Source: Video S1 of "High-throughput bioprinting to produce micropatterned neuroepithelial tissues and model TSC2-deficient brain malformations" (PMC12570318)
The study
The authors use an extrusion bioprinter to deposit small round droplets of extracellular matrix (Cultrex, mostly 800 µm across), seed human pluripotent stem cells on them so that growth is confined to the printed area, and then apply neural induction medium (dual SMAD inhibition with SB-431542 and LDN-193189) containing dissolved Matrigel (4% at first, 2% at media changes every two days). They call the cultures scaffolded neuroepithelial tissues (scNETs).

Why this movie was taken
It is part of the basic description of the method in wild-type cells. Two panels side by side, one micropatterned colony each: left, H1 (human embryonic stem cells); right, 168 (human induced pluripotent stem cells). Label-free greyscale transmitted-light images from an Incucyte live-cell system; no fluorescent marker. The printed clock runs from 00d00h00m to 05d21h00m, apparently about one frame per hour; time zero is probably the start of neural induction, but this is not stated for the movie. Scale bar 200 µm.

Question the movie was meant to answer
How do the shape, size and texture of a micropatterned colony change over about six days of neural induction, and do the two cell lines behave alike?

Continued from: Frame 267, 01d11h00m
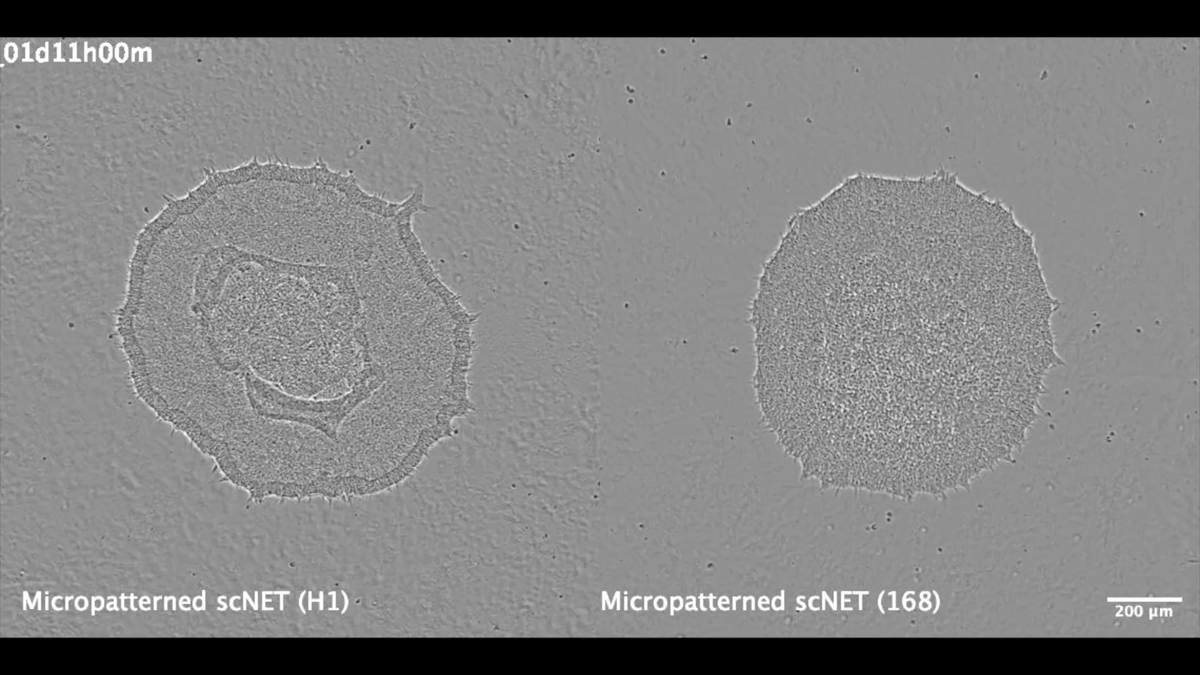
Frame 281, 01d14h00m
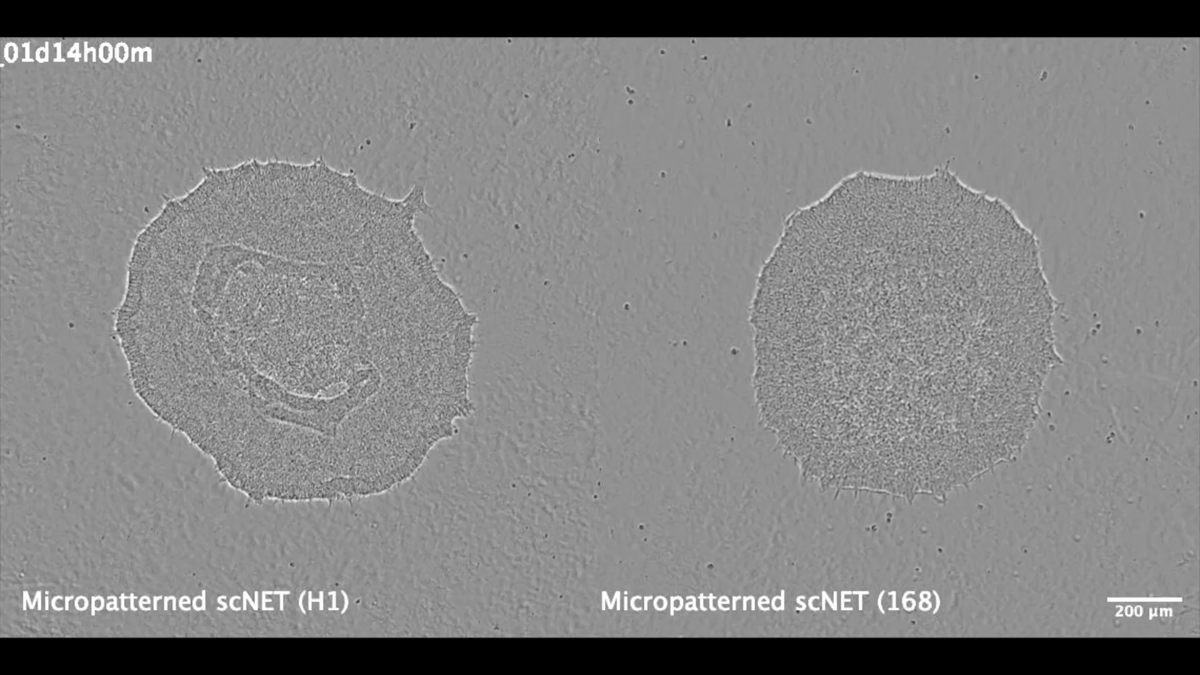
Both sheets change slowly, with inward contraction nearly balanced by peripheral adhesion. In H1, the inner rim and lower crescent persist around an opening that tightens from about 365 to 350 µm, mainly along its lower and lateral flanks, so closure is slow rather than stopped. The larger change is in the striated strip just inside its outer margin, which loses contrast over three hours and survives mainly along the lower side. Cells there may be thickening or meeting the fold above, as they would if the border were becoming more uniform in height. The inner rim's flanks soften too, however, so focus could explain much of this.

In 168, the coarse centre again becomes finer gradually, repeating the earlier cycle of sudden coarsening and slow fading; this fits drifting focus better than cells remodelling. Smooth edge segments now stand out between thin spikes on the lower margin as well as the upper. The spikes are probably retraction fibres or adhesive tethers. Neither outline shrinks further: both colonies gain about 2% in area, so the early inward pull on the margins is no longer winning.

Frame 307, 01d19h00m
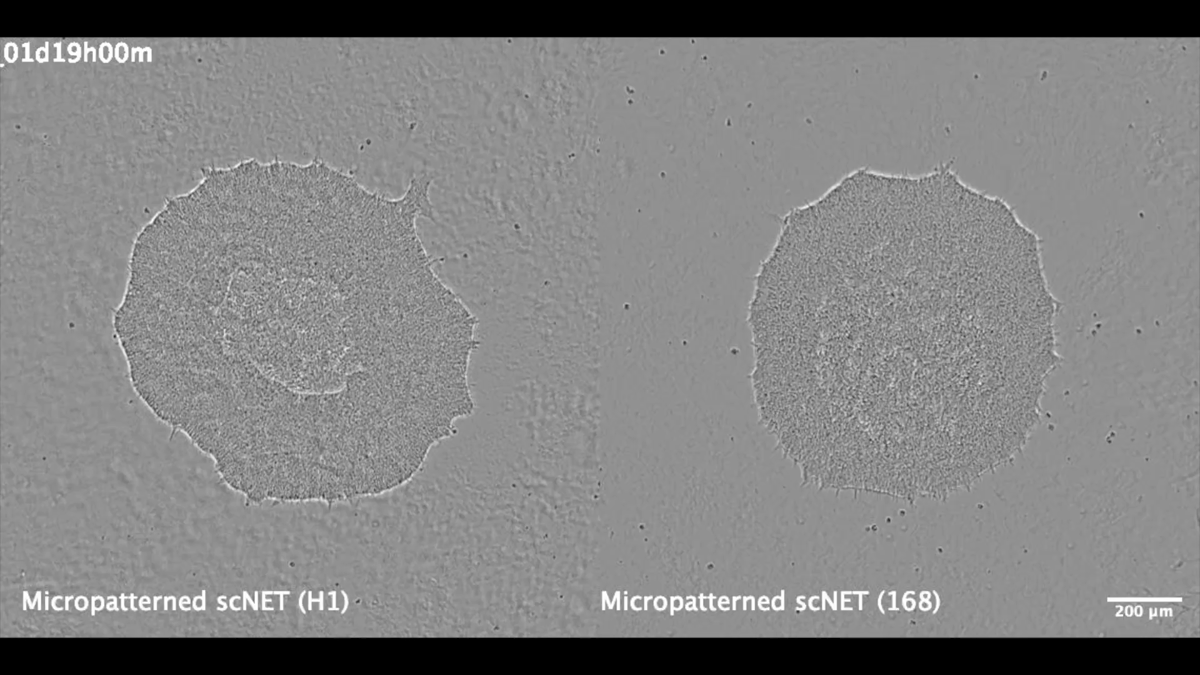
In H1, the overlying layer probably settles against the cells beneath it or thickens along its leading part. The smooth band behind the rim, with its angular corners and lower crescent, shrinks by 15 h and is gone by 16 h, replaced by the same granular texture as the surrounding fold. It does not return through 19 h, and the lower rim stays visible where the band vanished, so focus alone is a poor explanation. A fluid gap may have drained or a thin shelf filled with cells; the view cannot separate these. The opening narrows only from about 350 to 330 µm, so this is mostly consolidation, with closure coming to an end.

H1's largest outer protrusion lengthens by roughly 20 µm while the flank at its base stays where it was, leaving fine fibres beyond its tip. Cells there are therefore probably extending outward, rather than the margin retreating from a fixed attachment.

In 168, coarse texture repeatedly strengthens and fades over the centre, with no traceable front or clear change in outline.

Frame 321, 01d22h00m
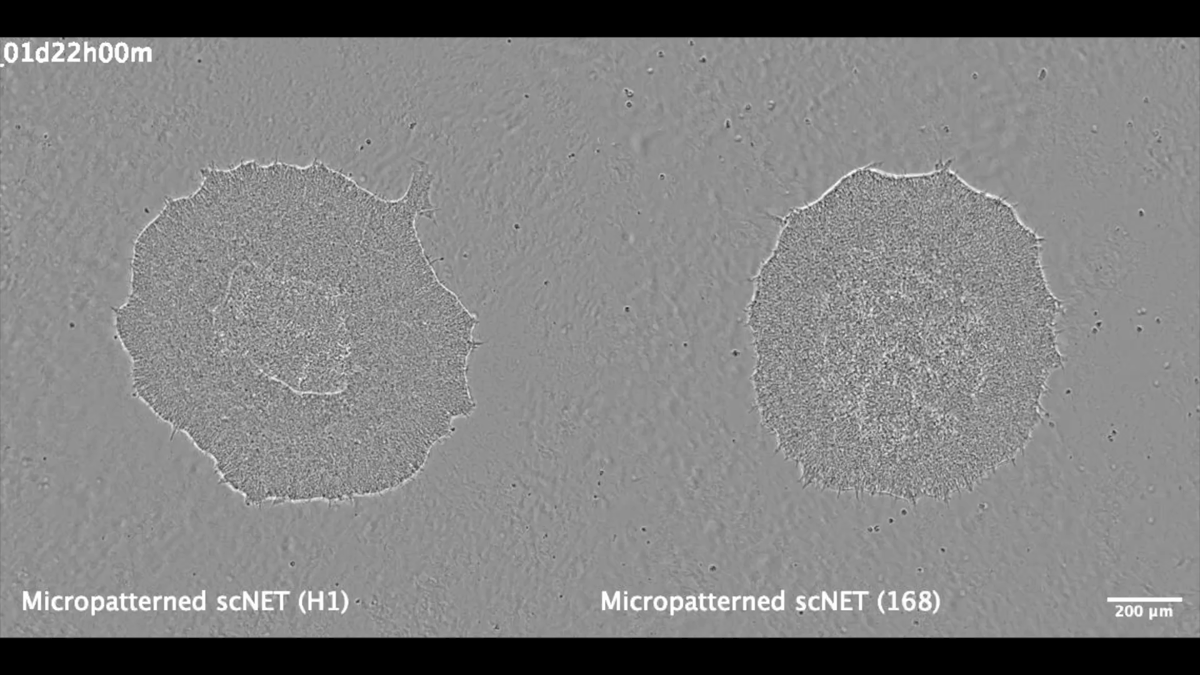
Inward closure has now stopped in H1: the opening stays about 330 µm across, without measurable change over three hours. Its upper and lower edges run as fairly straight segments between corners, and a short tail still trails from the lower corner, varying in sharpness from hour to hour. A contractile edge pulled taut between surviving tethers would look like this. The flank nearest the large outer protrusion remains hard to trace. The smooth band has not returned, which supports lasting consolidation behind the rim. At the outer margin, H1's largest protrusion lengthens by roughly another 40–50 µm from an unmoved base, so cells continue to extend there.

In 168 the central cells turn coarse again within the last hour, in the same region as before. This time the periphery coarsens too, and fine fibres beyond the margin sharpen, so focus probably explains most of the change. The recurring central zone still suggests a difference in height or layering. Its outline holds, apart from slow spreading that began after its smallest size at about 17 h, showing that adhesion now at least matches contraction.

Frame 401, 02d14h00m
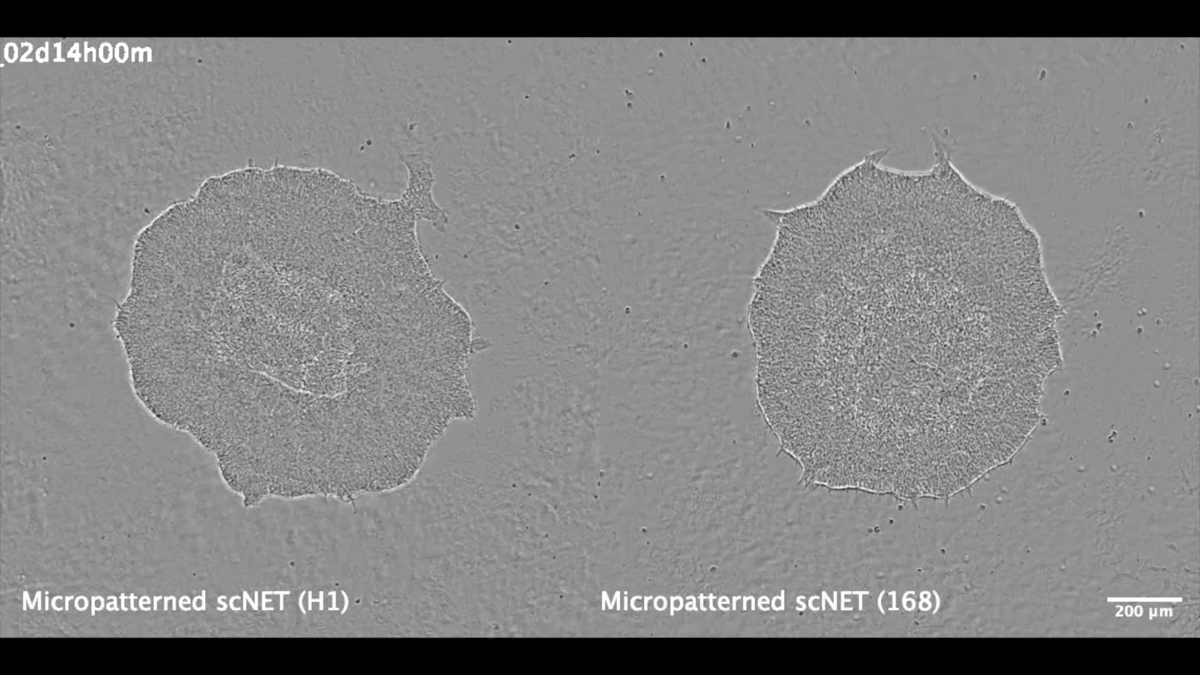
Both margins simplify around a few attachments, but the two sheets move differently. In 168, the upper corners and their spikes extend outward by roughly 10–20 µm while the edge between them moves by no more than about 5 µm. The deeper curve there therefore comes mainly from advancing corners, not from the edge being pulled in. Many fine spikes along the lower edge give way to smoother arcs: weak adhesions have probably slipped, with actin cables drawing the edge taut between stronger ones, as cables do across non-adhesive gaps in other epithelia (PMC4309897). H1 draws in slightly, by 10–15 µm along its upper margin and one flank, losing about 3% of its area, and deepens a concavity on its lower flank, so net contraction is visible only there. Its largest protrusion broadens beyond a narrow base, as cells spread outward from it.

H1's opening remains, at most slightly narrower across its short axis, so sixteen hours bring almost no closure. The upper rim fades while the lower stays distinct, perhaps because the overlying layer has flattened there, or through focus. In 168 the coarse centre persists throughout at varying contrast, strengthening the case for a real difference in height or layering.

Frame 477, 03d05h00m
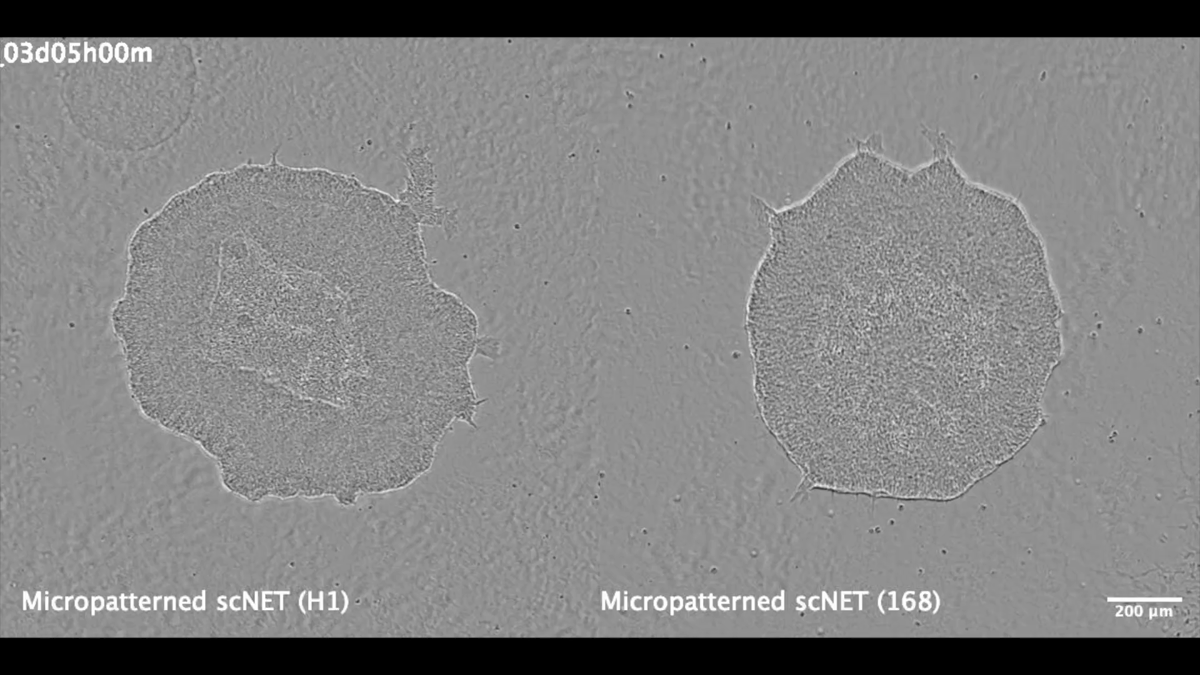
The margins of both colonies now expand more than they contract. H1's two flanks move outward by about 25 µm each, mostly after 02d22h, and its area rises by about 5%. The 168 area rises by a similar amount, as its two upper corners advance roughly 15–25 µm and fill out into broader points with fine fibres beyond. The edge between them advances less and ends as a V-shaped notch. Proliferation or easing contraction could supply the outward push; these images cannot separate them. Tension still shapes the edge locally: the small teeth along the 168 lower edge and outer flank gradually disappear, leaving straighter segments between a few persistent corners, and cells near the margin line up in radial rows. Coarse texture in the centre still varies from hour to hour.

In H1 the opening stays near 350 µm, but its upper rim, faint earlier, returns as a sharp line ending in a pointed corner. That argues against my suggestion that the overlying layer had flattened there. The lower rim straightens, consistent with tension between tethers. The large outer protrusion grows little further, so sustained spreading there now looks less likely.

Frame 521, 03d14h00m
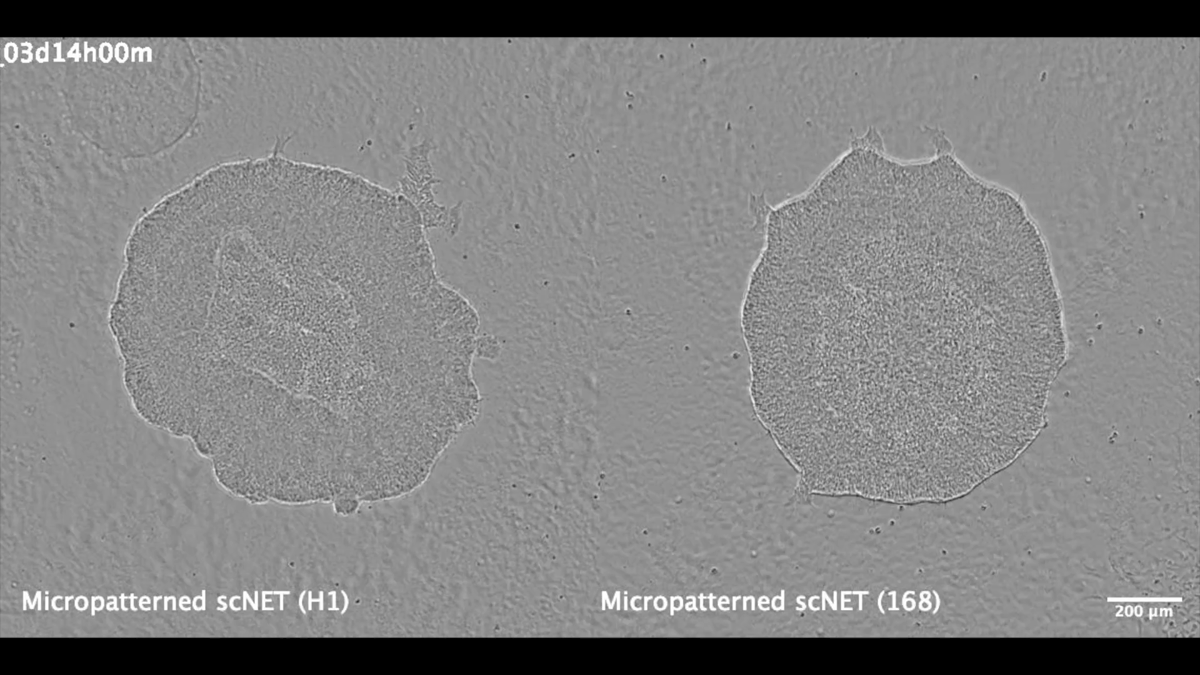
Outward growth continues at both margins, probably because proliferating cells add pressure or bulk contraction eases. In 168, the V-shaped notch between the upper corners becomes a shallow, smooth arc, mostly by 10 h, because its inner edge moves outward by about 20–25 µm while the corners advance only 5–10 µm. An actin cable strung between slower corners would straighten the edge this way as the sheet behind it pushes out. The bumpy outer flank also rounds out, and 168 gains about 5% in area.

H1's margin smooths too: spikes along its outer flank disappear, its lower side bulges slightly, and it broadens by about 20 µm, gaining about 6% in area. Its opening remains near 350 µm, so closure stays stalled while the periphery grows: the inner rim and the outer margin now behave independently. The coarse 168 centre also persists without a traceable inner edge.

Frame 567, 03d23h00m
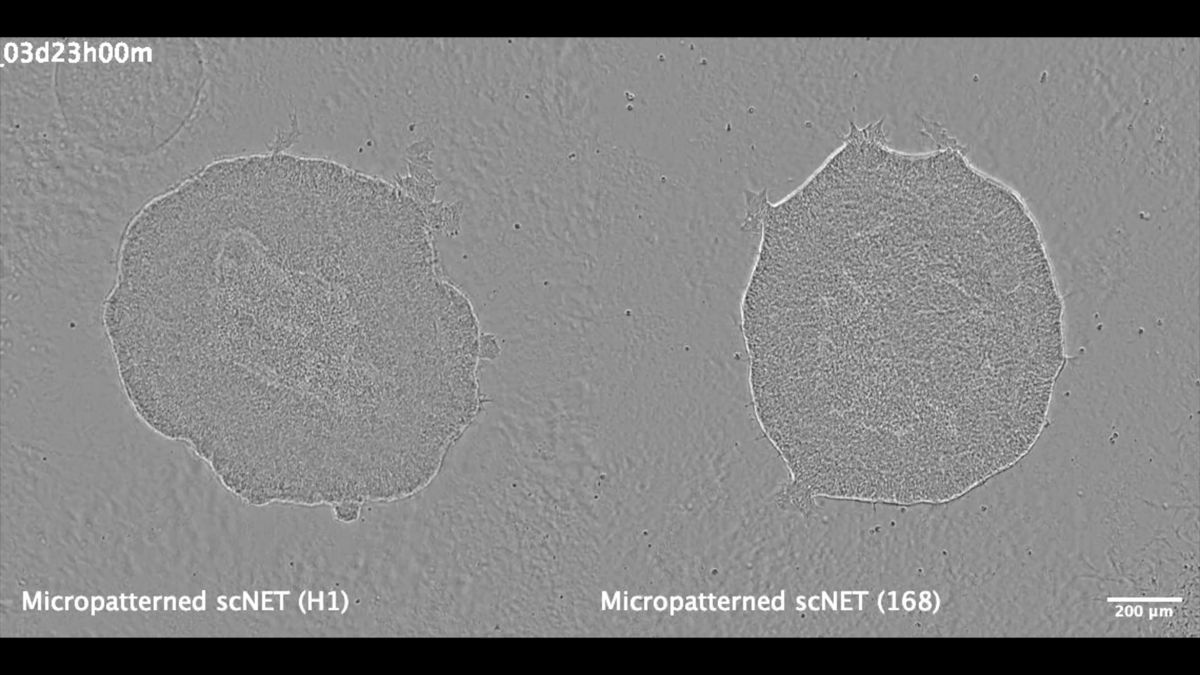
Outward filling continues at the margins of both sheets, each gaining about 4% in area. In 168, the shallow arc between the upper corners moves out steadily by about another 20 µm, one of the corners moves out with it, and the neighbouring edge pulls nearly straight behind a bright rim. Growth pressure against a taut actin cable would produce this, though thickening at the edge could add brightness. Beyond some corners, ragged fibres lie outside the smoother edge, probably adhesions or cell remnants left as the sheet rounds up.

The coarse centre of 168 blends into its periphery, and short, irregular lines cross the sheet from about 21 h. These may be shallow buckles in a crowding epithelium, but focus could also contribute.

H1 rounds its flanks and fills in toward the base of its large protrusion, without engulfing it. Its opening persists near 350 µm, inside a centre that stays clearly coarser than the surrounding fold; the lower rim sharpens and then fades without travelling, so closure remains stalled.

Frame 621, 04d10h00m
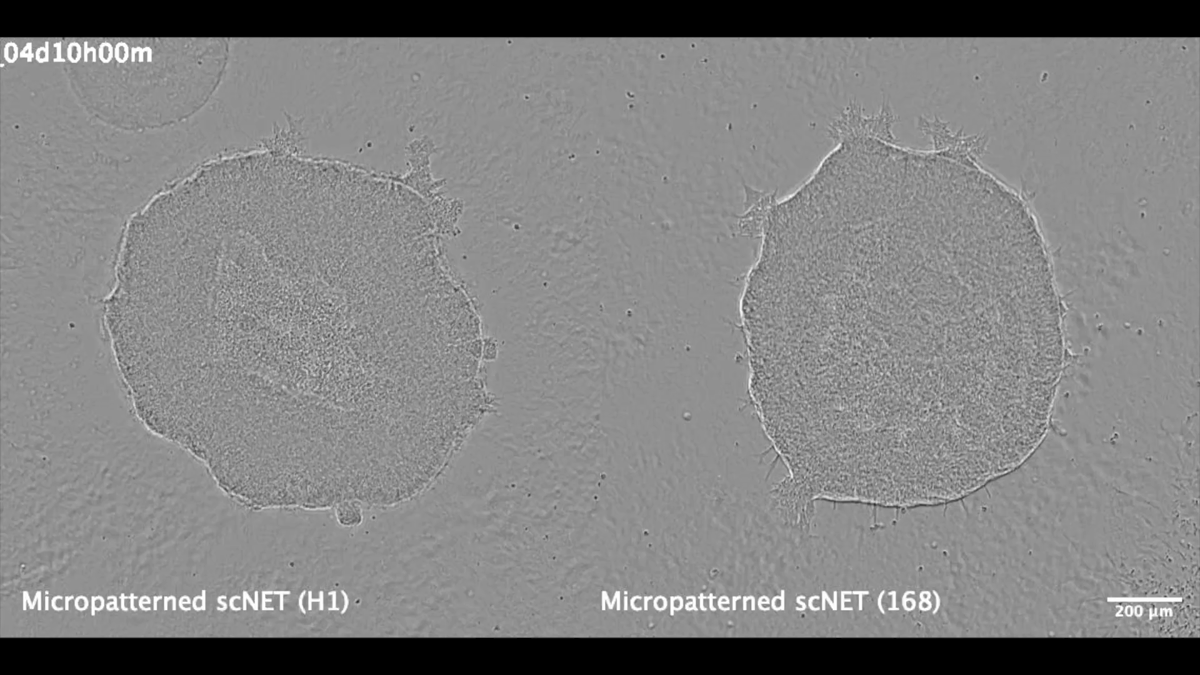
Cells at both margins are probably now extending outward as fine processes, while the sheets behind them hold nearly still. In 168, the corner clusters broaden into branched fans. From about 04d02h, thin spikes also appear along the flanks and then more densely along the lower edge, some reaching roughly 40 µm. The main edge does not retreat as they lengthen, so retraction fibres are a poor explanation and active protrusion is likelier; focus may still exaggerate the thinnest ones. This revises my reading of the ragged fibres as mere remnants. They could be filopodia, cells beginning to migrate or early neurites, but unlabelled images cannot identify them. H1 does the same more modestly at its upper spike and large protrusion.

The smooth edge segments have nearly stopped moving, most by less than 10 µm, so the further gain in area, about 5–8%, comes mainly from the fans and from H1 filling in beside its protrusion. Lines inside 168 come and go, so stable folds remain unproven. H1's opening persists, its lower rim sharpening near 02h and fading without travel.

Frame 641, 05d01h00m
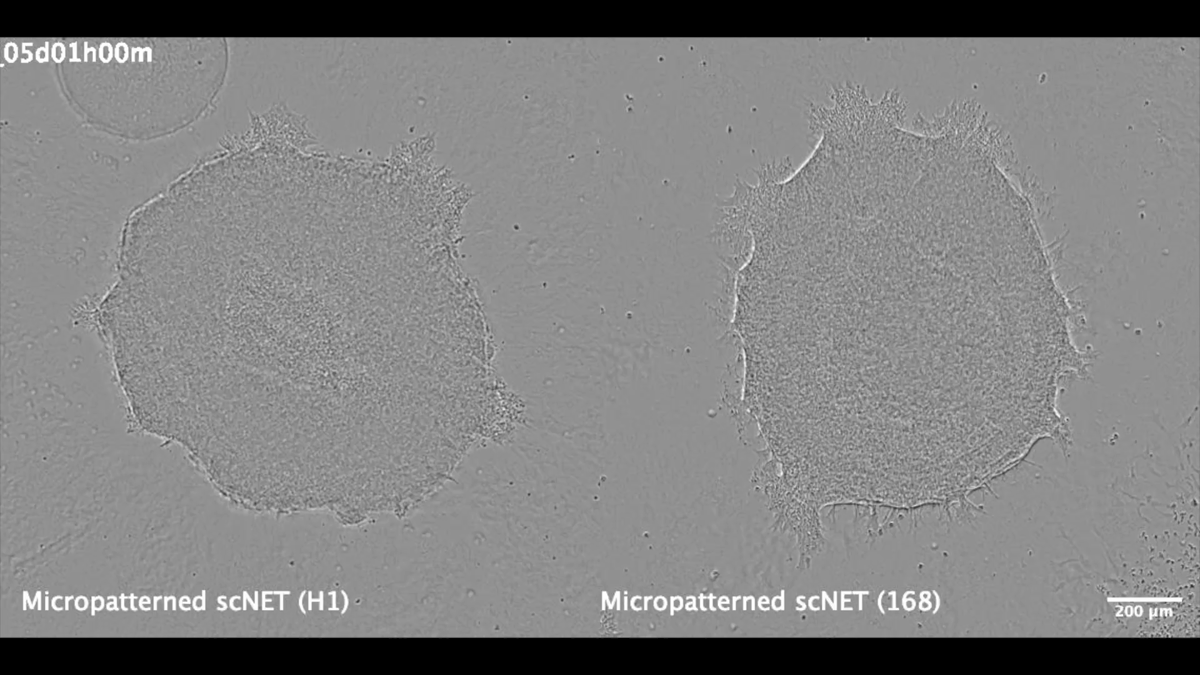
Cells are now spreading out of both colonies onto the surrounding surface, mainly at the corners where processes had appeared. In 168, the branched fans widen, fill with granular, cell-like texture and reach about 60–90 µm farther out. Most of this falls between 04d11h and 04d23h, when no frames were recorded, so its exact timing is unknown. H1 follows more modestly: its upper fans broaden, a new one forms on the lower flank and two small knobs are absorbed or flattened. The fans' breadth and density favour collective migration over isolated neurites, though neither cell identity nor the trigger is visible.

In 168, smooth concave edge segments persist between the fans and break up further by 05d01h. Contractile cables probably still hold there, while cells elsewhere escape confinement.

H1's inner rim, sharp at 04d11h, is barely traceable after the gap, leaving a faint coarse centre. The layers may have merged or thickened, but the softer focus prevents calling this closure.

